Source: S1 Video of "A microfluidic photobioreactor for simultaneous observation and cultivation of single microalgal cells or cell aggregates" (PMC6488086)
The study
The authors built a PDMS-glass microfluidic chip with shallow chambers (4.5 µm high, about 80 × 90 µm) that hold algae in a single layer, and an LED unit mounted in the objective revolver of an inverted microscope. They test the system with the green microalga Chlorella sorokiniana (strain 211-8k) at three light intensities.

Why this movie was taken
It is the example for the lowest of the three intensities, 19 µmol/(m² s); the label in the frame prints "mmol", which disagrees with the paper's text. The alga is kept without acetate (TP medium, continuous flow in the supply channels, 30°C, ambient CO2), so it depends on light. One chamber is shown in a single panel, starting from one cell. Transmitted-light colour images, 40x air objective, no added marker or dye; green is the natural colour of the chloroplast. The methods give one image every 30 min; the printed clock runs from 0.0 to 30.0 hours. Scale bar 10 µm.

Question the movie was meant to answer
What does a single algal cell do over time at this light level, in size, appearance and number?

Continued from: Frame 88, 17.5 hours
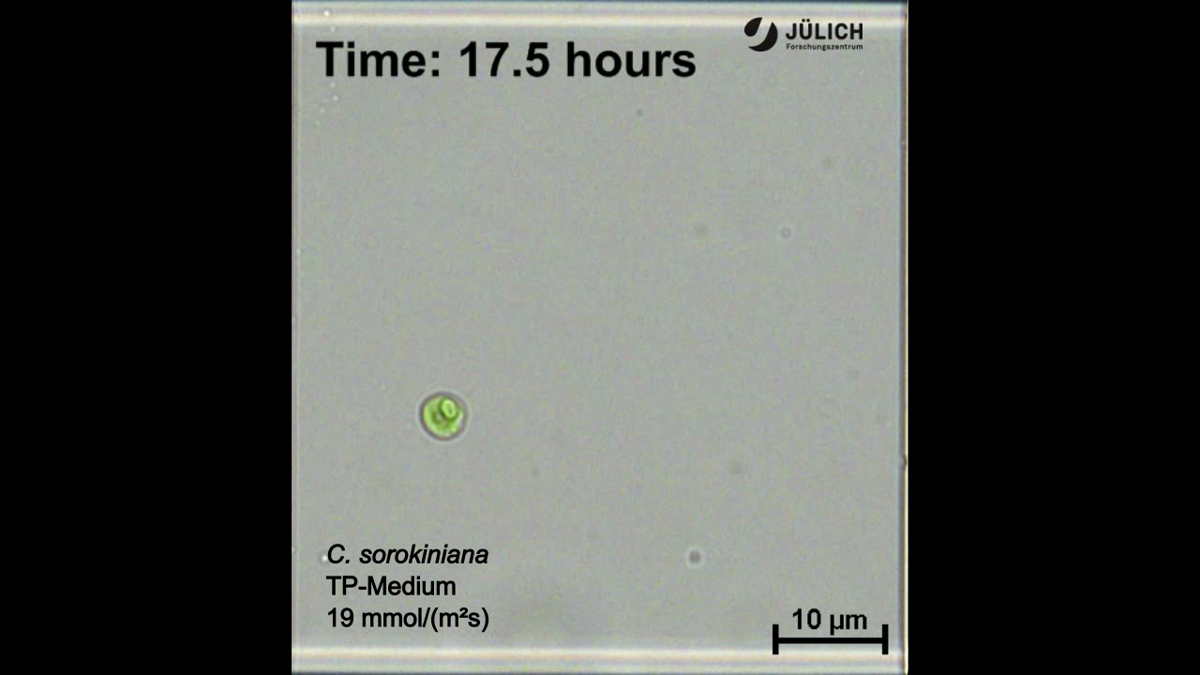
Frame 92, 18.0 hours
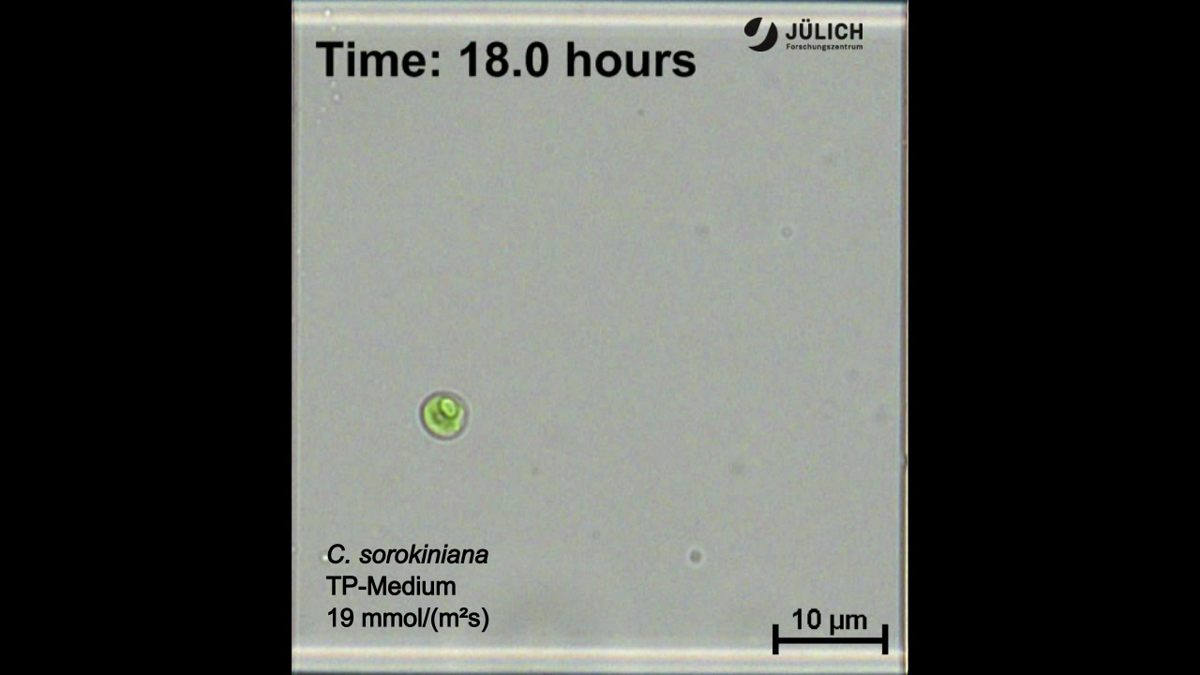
The cell shows no visible change: at 18 hours it is still single and round, with no partitions and its chlorophyll retained. That is uninformative about growth, because even a 25-hour volume doubling would add only about 0.02 µm to its diameter in half an hour. The refractile body keeps its place and rimmed form beside dense chlorophyll, so the cell's orientation remains nearly fixed and the interior shows no rearrangement suggesting autospore formation.

One caution applies to my earlier sizes: the scale bar makes this chamber only about 55 µm wide, against the stated 80 µm, so if the whole chamber is shown, the cell could be about half again as large as I reported. The doubling-time estimates rest on proportional growth and would hold, but my argument that the cell began with room to roll in a 4.5 µm-high chamber would be weaker.

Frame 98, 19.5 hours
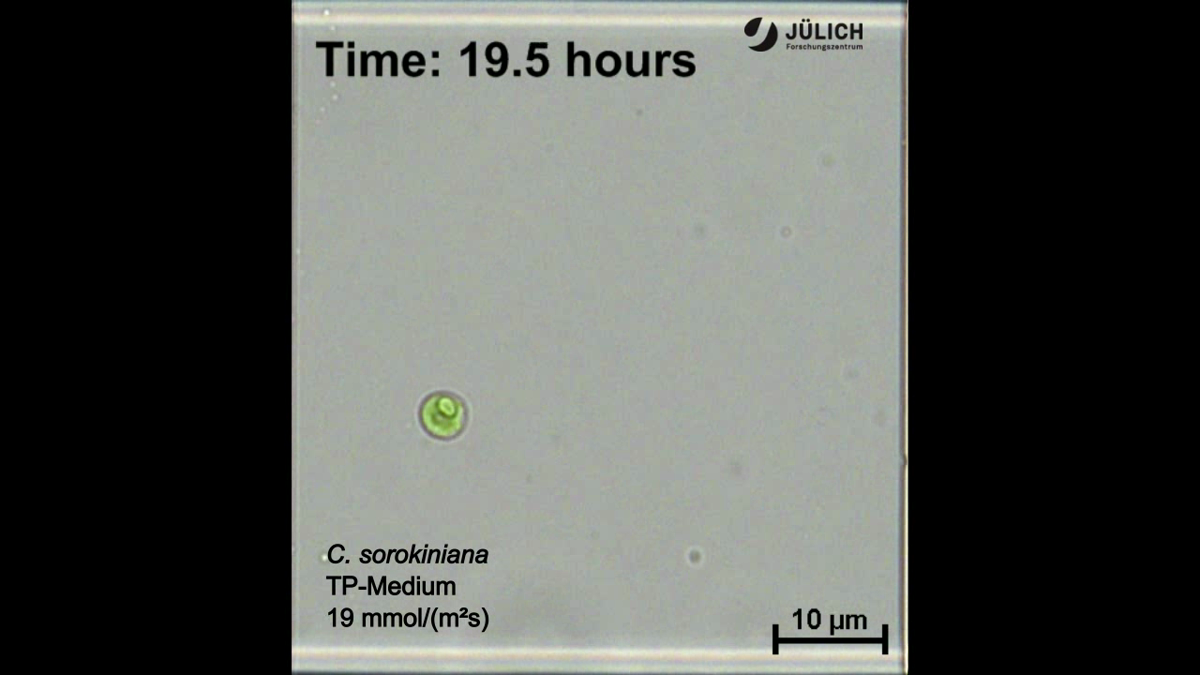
The cell is still growing slowly without visible division: at 19.5 hours it is single and round, with a smooth wall, retained chlorophyll and no partitions. It is nearly 0.1 µm wider than at 18 hours, in line with a volume doubling in very roughly 18 hours.

The cell's volume is now about 1.8 times the starting value, close to what would be needed to make two daughters of its starting size, yet nothing shows that it has begun to divide. In other algae that divide by multiple fission, cells commit to division after reaching a threshold size and can keep growing before they divide (PMC8232753), so this cell could already be committed. Low light is probably stretching the pre-division growth phase by limiting the carbon surplus, though the cell's starting age is unknown.

The refractile body keeps its position and rim, with a dark curved border beside it that may be slightly clearer through tilt or focus. It is still one body, so there is no visible sign of chloroplast or pyrenoid division, if it is a pyrenoid.

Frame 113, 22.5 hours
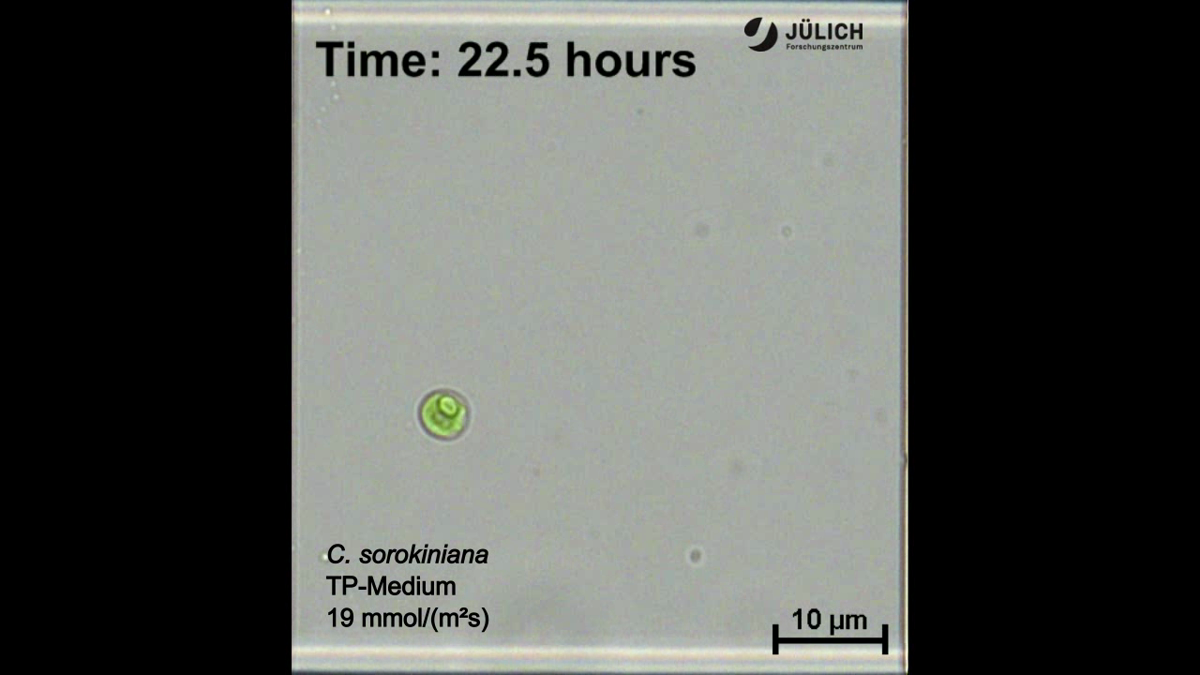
The cell is growing steadily without visible division. At 22.5 hours it is single and round, and its outline is about 0.2 µm wider than at 19.5 hours, which corresponds to one volume doubling in roughly 16 hours. Its volume is now about twice the starting value. This rate is similar to that since about 8 hours and more than twice that of the first 8 hours, so the early slowness was a lag rather than the cell's limit at this light level. Photosynthesis must on average exceed respiration and pay for new wall, membrane, cytoplasm and pigment, because chlorophyll absorption has risen along with size.

The refractile body remains single and on the same side of the cell. The chlorophyll around it looks more unevenly divided into denser and clearer areas, with a more distinct dark curve beside the body. This could be a growing, lobed chloroplast, or only slight tilt or focus. No boundary crosses the whole cell, so the pattern is not evidence of autospore formation.

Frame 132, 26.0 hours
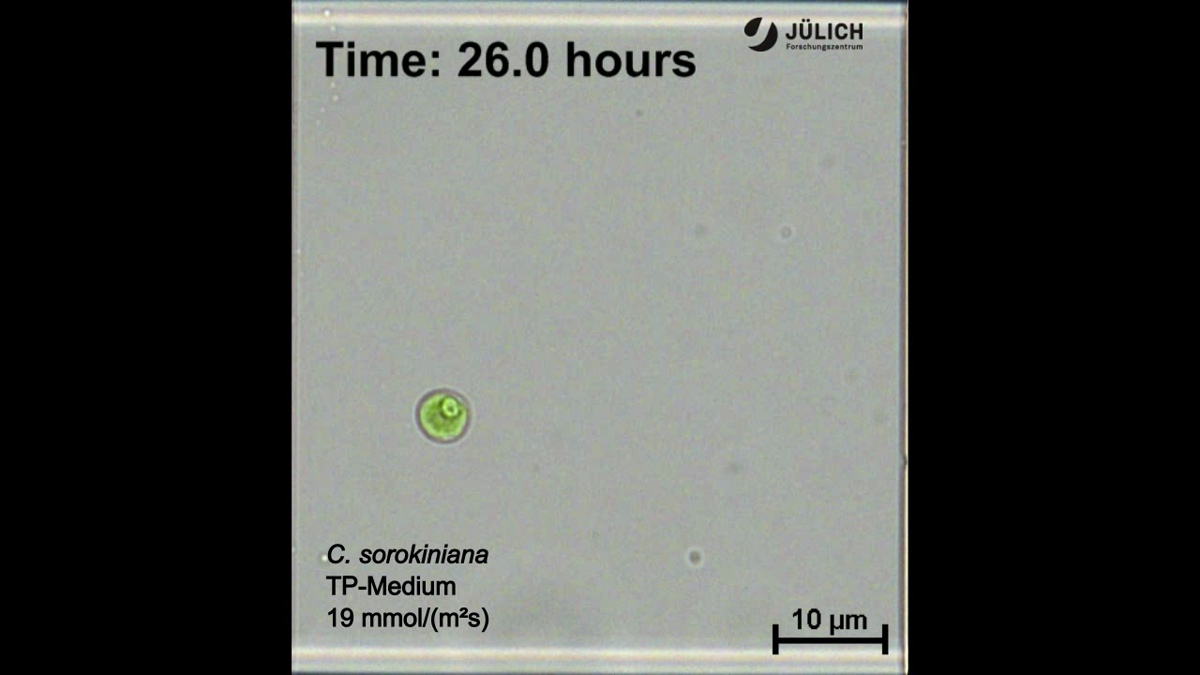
The cell is still in its growth phase, clearly enlarging but not dividing. At 26 hours it is single and round, about 0.3 µm wider than at 22.5 hours and about 1.1-1.3 µm wider than at the start. If it is still spherical, its volume has risen about 2.5-fold, an average doubling time of roughly 20 hours that includes the slow first hours. Photosynthesis therefore earns more than respiration spends, even at this light level. By the scale bar the cell is now wider than the 4.5 µm chamber height, so slight flattening could make its width overstate volume growth.

The cell is past the size needed for two daughters as large as itself at the start, but no partitions show that it is dividing. The refractile body remains single and on the same side, but it now looks smaller and rounder, with a small dark spot inside its bright rim; this may be tilt, or the first change in the body itself. The chlorophyll looks more even, so the patchiness at 22.5 hours was probably tilt or focus rather than lasting chloroplast lobing.

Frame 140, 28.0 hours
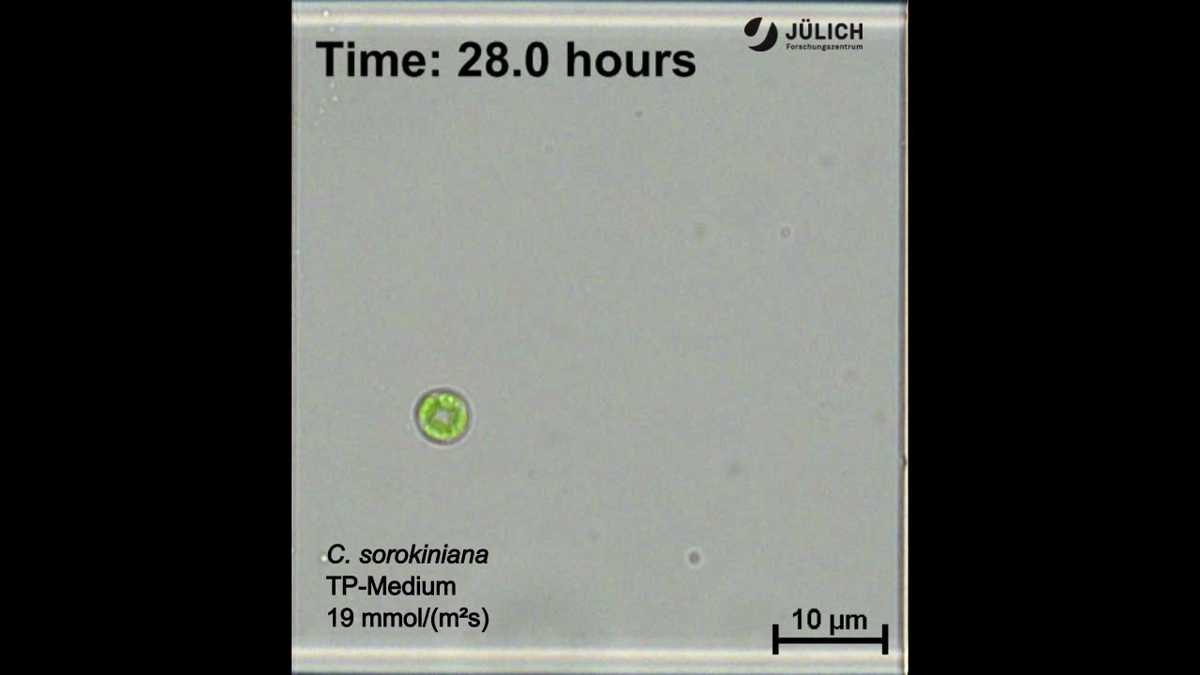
The cell's interior has reorganised within about two hours, and it is probably preparing to divide. The refractile body broke up first: at 26.5 hours it held several dark spots, and by 27 hours only a few small bright spots remained near its old place. By 27.5 hours a pale, angular region had opened in the centre, and at 28 hours chlorophyll lobes surround it, one of them where the body had been.

The chloroplast is probably being divided. In the alga Chlamydomonas the pyrenoid dissolves around chloroplast division and re-forms afterwards (PMC13086578), so the body's break-up would fit a pyrenoid, though a vacuole could also fragment. A roll that turned the cup-shaped chloroplast's opening toward the viewer, or a focus shift, could look similar; the spots staying near the old site argue against a large roll.

Expansion has nearly stopped: the cell is only about 0.1 µm wider than at 26 hours, and most of that came before 27 hours. Fixed carbon and energy may now be going into division rather than enlargement. The outline remains one round cell. No complete partitions or separate daughters are visible, so division is not yet shown.

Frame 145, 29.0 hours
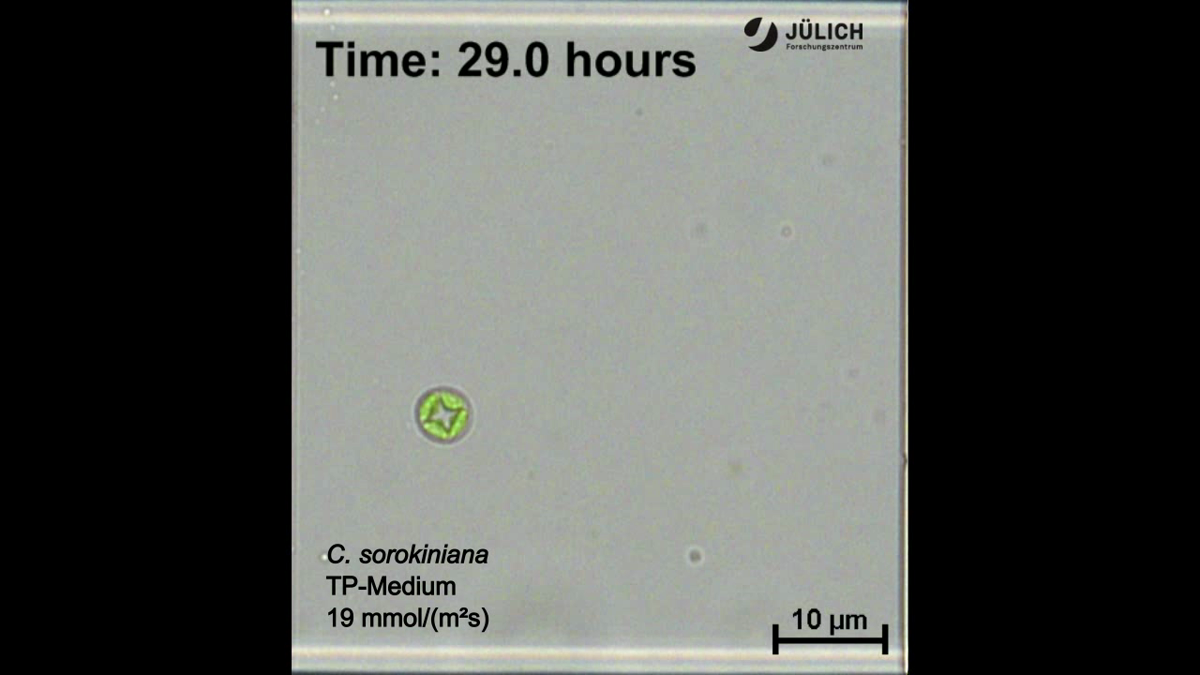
The cell is probably partitioning its contents into four units inside the intact mother wall, which is autospore formation. The pale central region sharpened by 28.5 hours, and by 29 hours it is a dark-edged, four-pointed star. Its points reach outward between four blocks of chlorophyll, so the star is probably the space between forming daughters. Because the pattern has become clearer and more symmetric over successive time points, a chance roll or focus shift, which I considered at 28 hours, is now unlikely. In the authors' movies of the same alga in brighter light, similar blocks around a central space precede autospore release. Lobing of one undivided chloroplast around a vacuole would still look similar, and nuclei and new walls cannot be seen here.

The outline remains one round cell, unchanged in width since 28 hours, so nothing has been released and growth has paused. If four daughters share a mother about 2.6 times the starting volume, each would be roughly two-thirds of the starting cell's volume, so that cell may already have been partly grown. Low light appears to leave this reorganisation quick, at about two to three hours, against roughly 26 hours of preceding growth.

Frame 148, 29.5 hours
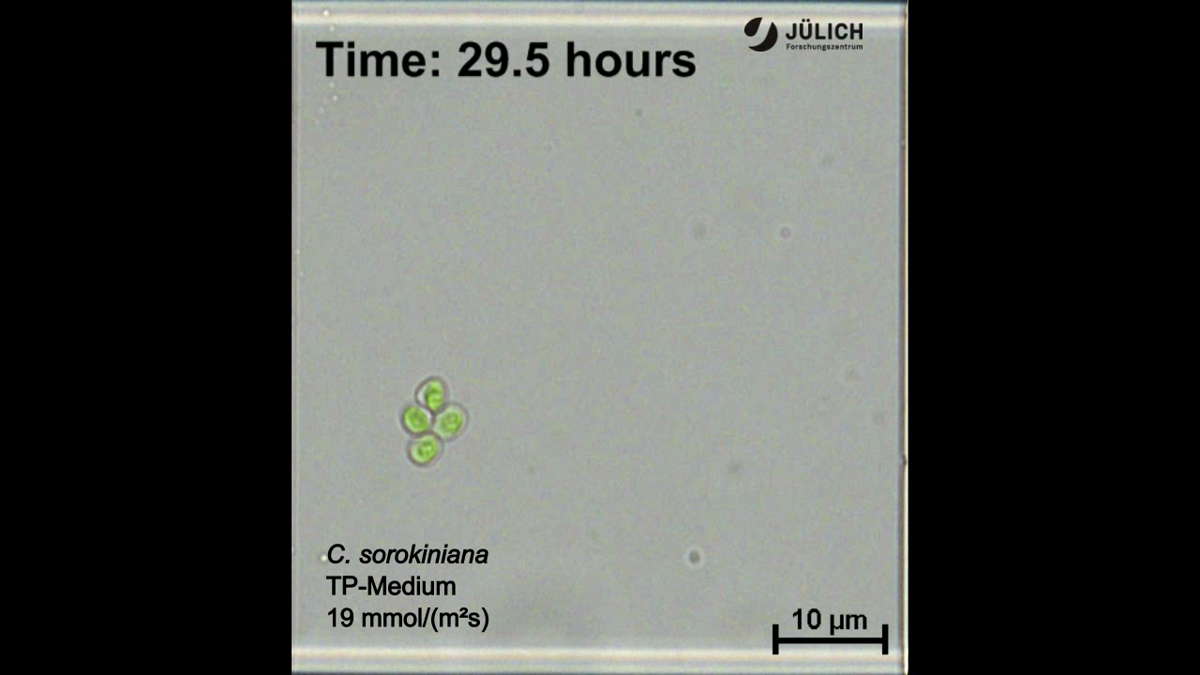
The mother cell has completed multiple fission. Within half an hour it released four autospores, the product of two rounds of division; its wall presumably gave way. They sit as a touching diamond about 8 µm long, too large for the intact mother wall. No empty wall is visible; in the authors' brighter-light movies a thin, faint wall lies beside newly released daughters, so here it may be too transparent to see, or washed away. The release of four complete cells so soon after the star pattern implies that they were already nearly finished at 29 hours.

Each daughter has its own outline and a share of chlorophyll beside a clearer region, which fits an inherited cup-shaped chloroplast. They are about 2.9-3.1 µm across, so together they roughly match the mother's volume, and each is about 60% of the starting cell's. That cell was therefore probably already partly grown. At the mother's growth rates, which averaged one doubling in about 20 hours and later about 16-18 hours, these daughters would need roughly 32-40 hours to grow four-fold, so a full cycle at this light level probably exceeds 30 hours.

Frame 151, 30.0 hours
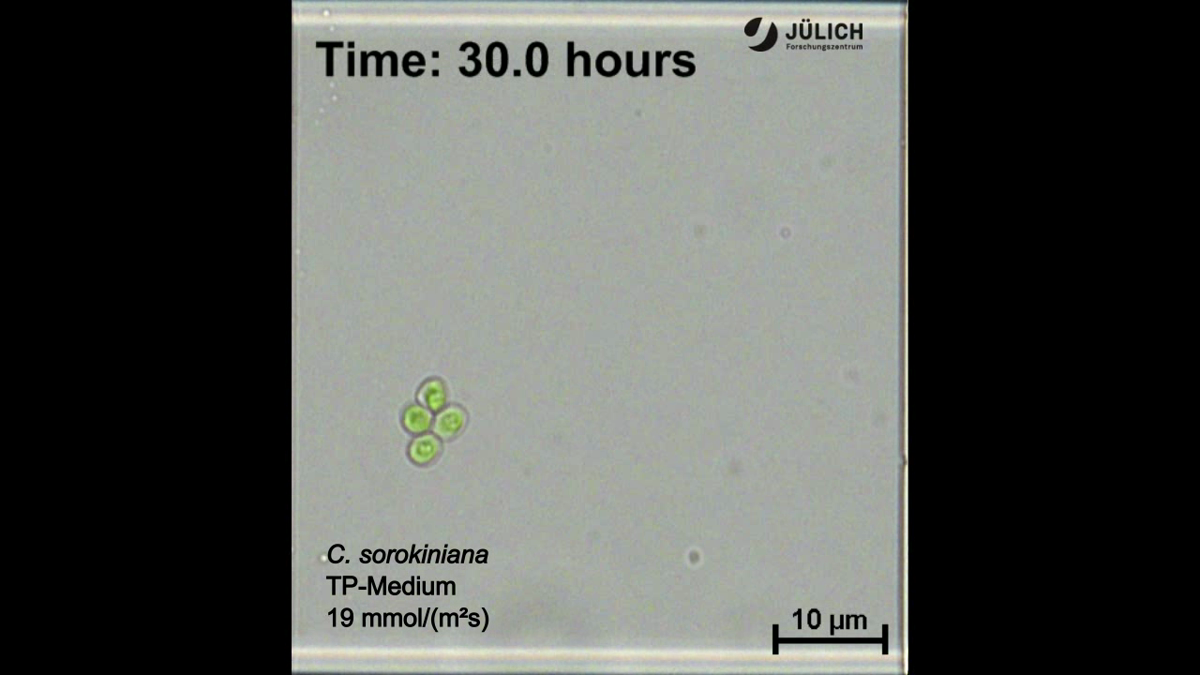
The four autospores have settled into the start of their own cycle, with no visible growth or further division. They keep the same touching diamond half an hour after release, each still about 3 µm across with its own chlorophyll. At the mother's doubling rate, each would widen by only about 0.02 µm in this time, so the unchanged size says nothing about whether photosynthesis and growth have resumed. Chlorella cannot swim, and the chamber probably has little flow, so the daughters would tend to stay where they were released. Sticky or transparent remnants of the mother wall could also hold them together; I inferred its rupture from the cluster's size and did not see the wall break.

Over 30 hours, one cell at this low light accumulated chlorophyll, grew about 2.5-fold or slightly more in volume and produced four daughters. Light alone therefore supported growth and division here, though one cell of unknown starting age cannot give a reliable full-cycle time.

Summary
*Chlorella sorokiniana* had no supplied organic carbon here, so photosynthesis had to pay for respiration and growth. For about 8 hours the one round cell barely enlarged, from about 3.5 to 3.7 µm across by the printed scale bar (at most about 17% in volume), yet its chlorophyll absorption roughly doubled. It then grew steadily to about 4.8 µm at 26 hours, doubling in volume about every 16-18 hours. Volume rose about 2.5-fold overall if the cell stayed spherical; flattening in the 4.5 µm chamber could inflate this.

A refractile body beside the chloroplast, probably the pyrenoid, broke up between 26 and 27 hours, just as expansion nearly stopped. By 29 hours the contents were four-parted around a central star, and at 29.5 hours four autospores lay where the mother had been, implying two rounds of division and wall rupture. They stayed clustered at 30 hours, with no visible further change.

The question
At 19 µmol/(m² s), this cell gained chlorophyll, grew about 2.5-fold in volume, and went directly from one cell to four. The movie answers clearly for number (29.0-30.0 hours) and for the course of size: slow to 8 hours, faster to 26 hours, then a pause. It answers partly for appearance: pigment deepens throughout growth and the interior reorganises at 26-29 hours, but without markers its parts cannot be identified. The chamber measures only about 55 µm wide by the scale bar, so absolute sizes may be too small; ratios and doubling times do not depend on this. The authors' single-cell examples in brighter light released eight daughters at about 20.5 hours (110 µmol/(m² s)) and about sixteen at about 14.5 hours (1941 µmol/(m² s)). That agrees with more light giving faster growth and more daughters, as in *Parachlorella* (PMC8232753), but one cell per intensity, each of unknown age, cannot establish it.

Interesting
1. The refractile body persisted for about 25 hours, then fragmented before the four-part pattern emerged. This strain is known to have a pyrenoid (PMC3639356), the species can surround it with starch (PMC4706179), and in *Chlamydomonas* the pyrenoid dissolves and re-forms around chloroplast division (PMC13086578). The same may happen here. Confidence is moderate, since a vacuole could look similar. Tagged Rubisco or starch staining, with electron microscopy, would test it.

2. Each daughter has about 60% of the starting cell's volume. The starting cell was therefore probably already partway through its cycle, and a full cycle may take roughly 32-40 hours, or longer if each daughter also begins with a slow phase. Confidence is moderate; following these daughters to their own division would test it.

3. Chlorophyll absorption rose about seven-fold while volume rose about 2.5-fold, and it began rising before the cell enlarged. The cell may have acclimated to dim light by adding light-harvesting pigment, which then allowed faster growth. Confidence is moderate: the illumination and a colourless particle stayed constant, but colour images give only a relative measure. Chlorophyll fluorescence or extraction, normalised to cell volume and compared across intensities, would test it.

